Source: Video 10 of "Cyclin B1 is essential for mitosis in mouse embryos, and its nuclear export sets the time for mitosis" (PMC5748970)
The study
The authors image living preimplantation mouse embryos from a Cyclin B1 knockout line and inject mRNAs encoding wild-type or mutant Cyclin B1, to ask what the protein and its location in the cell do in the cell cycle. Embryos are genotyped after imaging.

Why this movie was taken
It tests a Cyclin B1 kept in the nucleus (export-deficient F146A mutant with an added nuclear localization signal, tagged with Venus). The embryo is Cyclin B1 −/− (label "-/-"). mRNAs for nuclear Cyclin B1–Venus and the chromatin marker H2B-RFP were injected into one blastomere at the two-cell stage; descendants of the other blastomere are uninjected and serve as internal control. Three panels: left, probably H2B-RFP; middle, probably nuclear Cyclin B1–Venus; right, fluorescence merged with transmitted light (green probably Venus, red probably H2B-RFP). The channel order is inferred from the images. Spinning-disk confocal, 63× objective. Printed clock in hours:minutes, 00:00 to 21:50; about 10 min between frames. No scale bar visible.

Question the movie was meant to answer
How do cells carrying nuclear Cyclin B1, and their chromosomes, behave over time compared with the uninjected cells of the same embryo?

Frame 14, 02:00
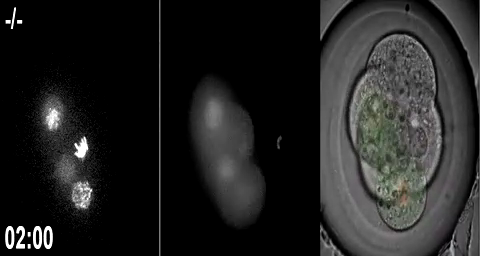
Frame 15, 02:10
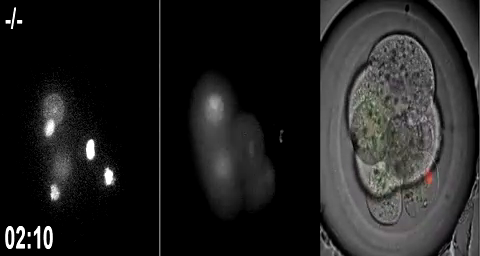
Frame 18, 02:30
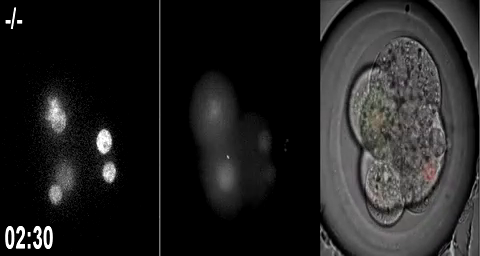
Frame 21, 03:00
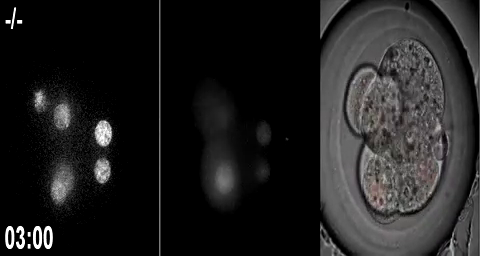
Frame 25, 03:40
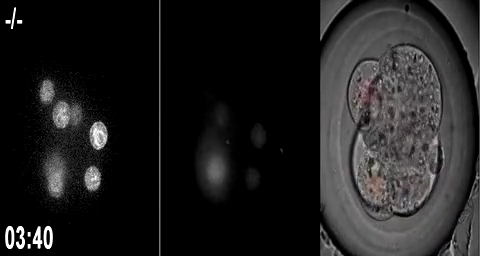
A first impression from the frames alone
Division order is largely kept across two rounds, and the delay widens: late lineages also run the longer second cycle. Seen: first anaphases fall at about 02:00-02:10 (two sharp cells), about 02:50-03:00 (upper blurred cell) and about 05:00 (lower blurred cell). Daughters assigned by position to the first two cells divide again at about 15:00-15:30, with one at about 17:10. The upper-left daughter of the third cell reaches anaphase at about 19:10. The left daughter of the fourth only starts condensing around 21:30-21:50. The second cycles are therefore about 13-15 h, about 16 h and at least 17 h, so initial lags of about 1 h and 3 h grow to about 4 h and 7 h. Two cells that look like sisters (the lower sharp cell's daughters) also separate by about 2 h. Inference: a constant cycle length would preserve the lags. Widening suggests a lineage-inherited slow state, or a shared resource running down with time (mutant cyclin, maternal protein, light tolerance) so that whoever is later pays more. Lineage assignment is by eye in one plane and some daughters are hidden.

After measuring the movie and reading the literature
Late-dividing embryo cells fall further behind next round
In one rescued mouse embryo, two late-born cells took longer over their next cycle than all four early-born cells, but another probable late-born cell did not, sisters differed by up to two hours, and one normal embryo widened in the same way, so nothing here points to an effect of the mutant protein.

No cause can be tested here: that needs 3D lineage trees in several embryos with matched H2B-only controls. What follows is one rescued embryo with four injected mother cells, and one wild-type embryo.

The first reader's division times hold. The two sharp cells, A and B, separate their chromosomes at 02:00-02:10, the upper blurred cell C at about 02:55, the lower blurred cell D at about 05:00. Daughters of A divide at 15:00 and about 15:25, those of B at 15:10 and 17:10, and the visible daughter of C at 19:10. The visible daughter of D is in interphase at 21:40 and condensed in the last frame, 21:50. Cycles are about 13.0, 13.4, 13.1, 15.1, 16.3 and at least 16.8 hours.

So 2 of the 4 expected late daughters are slower than all 4 early ones. The other two weaken the claim. A figure missed by the first reader, beside the C daughter at 17:30, is probably C's hidden second daughter; its 14.5-hour cycle lies inside the early range. D's second daughter is never seen to divide. B's two daughters, born together, differ by two hours. The lag of C grows from about 1 hour to 2.5-3.5; that of D from 3 to at least 6, on one nucleus.

The most useful comparison is the wild-type half of Video 2, carrying only H2B-RFP. Its two cells divide at 04:10 and 06:10; daughters of the first follow at 18:40 and 19:20, of the second at about 22:00 and 24:20. A mean lag of two hours becomes about four, and one sister pair differs by over two hours. It is one embryo and an earlier round, but it meets one of the reader's refutation conditions for a cause specific to the mutant. Video 9 also spreads out with time, without readable lineages.

Falling cyclin supply stays possible but minor. Venus relative to H2B is lowest in the two slowest cells, and the paper links cyclin level and location to mitotic entry. Against it, the B daughter with the lower reading divides first, and clipped blacks and focus distort the values.

The source paper shows stills of this movie in Fig. 5A and pooled phase lengths in Fig. 6; the passages and supplement read do not discuss division order. Growing asynchrony of mammalian cleavage is already described. This is a new instance of a known kind, of low interest.

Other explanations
1. Late-born lineages rebuild less nuclear Cyclin B1 from decaying mRNA and reach the mitotic threshold later: about 15% as a substantial contributor. Seen, for: Venus/H2B is lower in C1 and D1 than in A/B nuclei; the paper reports a low threshold (text and Fig. 4 legend) and shorter G2 with nuclear Cyclin B1 (Fig. 6). Seen, against: the bottom nucleus (B2) reads lower Venus/H2B than B1 (0.17 against 0.24; 0.29 against 0.34) yet divides 2 h earlier; the wild-type embryo widens without injected cyclin; mean G2 with nuclear cyclin is only about 80 min, so an extra 3 h means a G2 several times longer. Clipping and focus exaggerate the C1/D1 deficit, and the bottom reading is mixed with D2. Untested: mRNA decay, cause.
2. Light damage or general slowing with time: about 5-10%. Untested; could act in Video 2 too. Against: B1 and B2 share birth time and imaging yet differ by 2 h.
3. Inner/outer position after the 8- to 16-cell division slows one sister: about 30% for the sister gap only; no depth information. Background knowledge, not verified here.
4. Wrong lineage assignment: about 15% for any of B2, C2, D1; the division times stand. If the 17:30 figure came from D2 (about 12.5 h) the pattern would fail; its place beside C1, away from D2, argues against.
5. Frame repeats or clock error: excluded by the printed clock.

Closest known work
Nearest opened: PMC10978805 (find passages), a review saying that cleavage cycles lengthen differentially and become asynchronous, and citing Fabrèges et al. 2023 for stochastic desynchronisation of mouse, rabbit and monkey cleavages with linearly rising variance. Same: growing spread of division times. Different: not mother-to-daughter lag in a cyclin rescue. Fabrèges itself was not opened.
PMC9174281 (find passages): mouse embryos differ in synchrony of the third division; a panel correlates variation of second, third and fourth durations, and fluctuation of cell-cycle proteins is suggested. Different: embryo-level variation, no mother-daughter lag in the passages read.
PMC4034423 (find passages): 8- to 32-cell lineage trees in unperturbed embryos; passages seen concern division angle and fate.
PMC3851588 (abstract only): knockdown of cyclin B1 or B2 lengthens G2 in HeLa cells.
PMC6340703 (keyword search): only a reference-list match. PMC7571684 (opening only): order of fourth-round cleavage and inner cell fate in human embryos.
From memory, unverified: Kelly, Mulnard and Graham 1978, that descendants of the first-dividing mouse blastomere tend to keep dividing ahead.
Left as new: only the division times and lags of this one rescued embryo and of the wild-type embryo of Video 2.

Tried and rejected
Automatic tracking over frames 37-96 swapped A1 and D1 near frame 50; rejected for identity and for its later Venus traces. Venus in the first round as a cause of order: A and B saturate at the start and C and D are out of focus. Lineage timing in Video 9: PCNA fades and nuclei overlap, only the spread is usable, with a clock computed from frame number. Video 8: no chromatin marker. Searches for a mouse mother-daughter lag study found none in open text, which does not show that none exists.

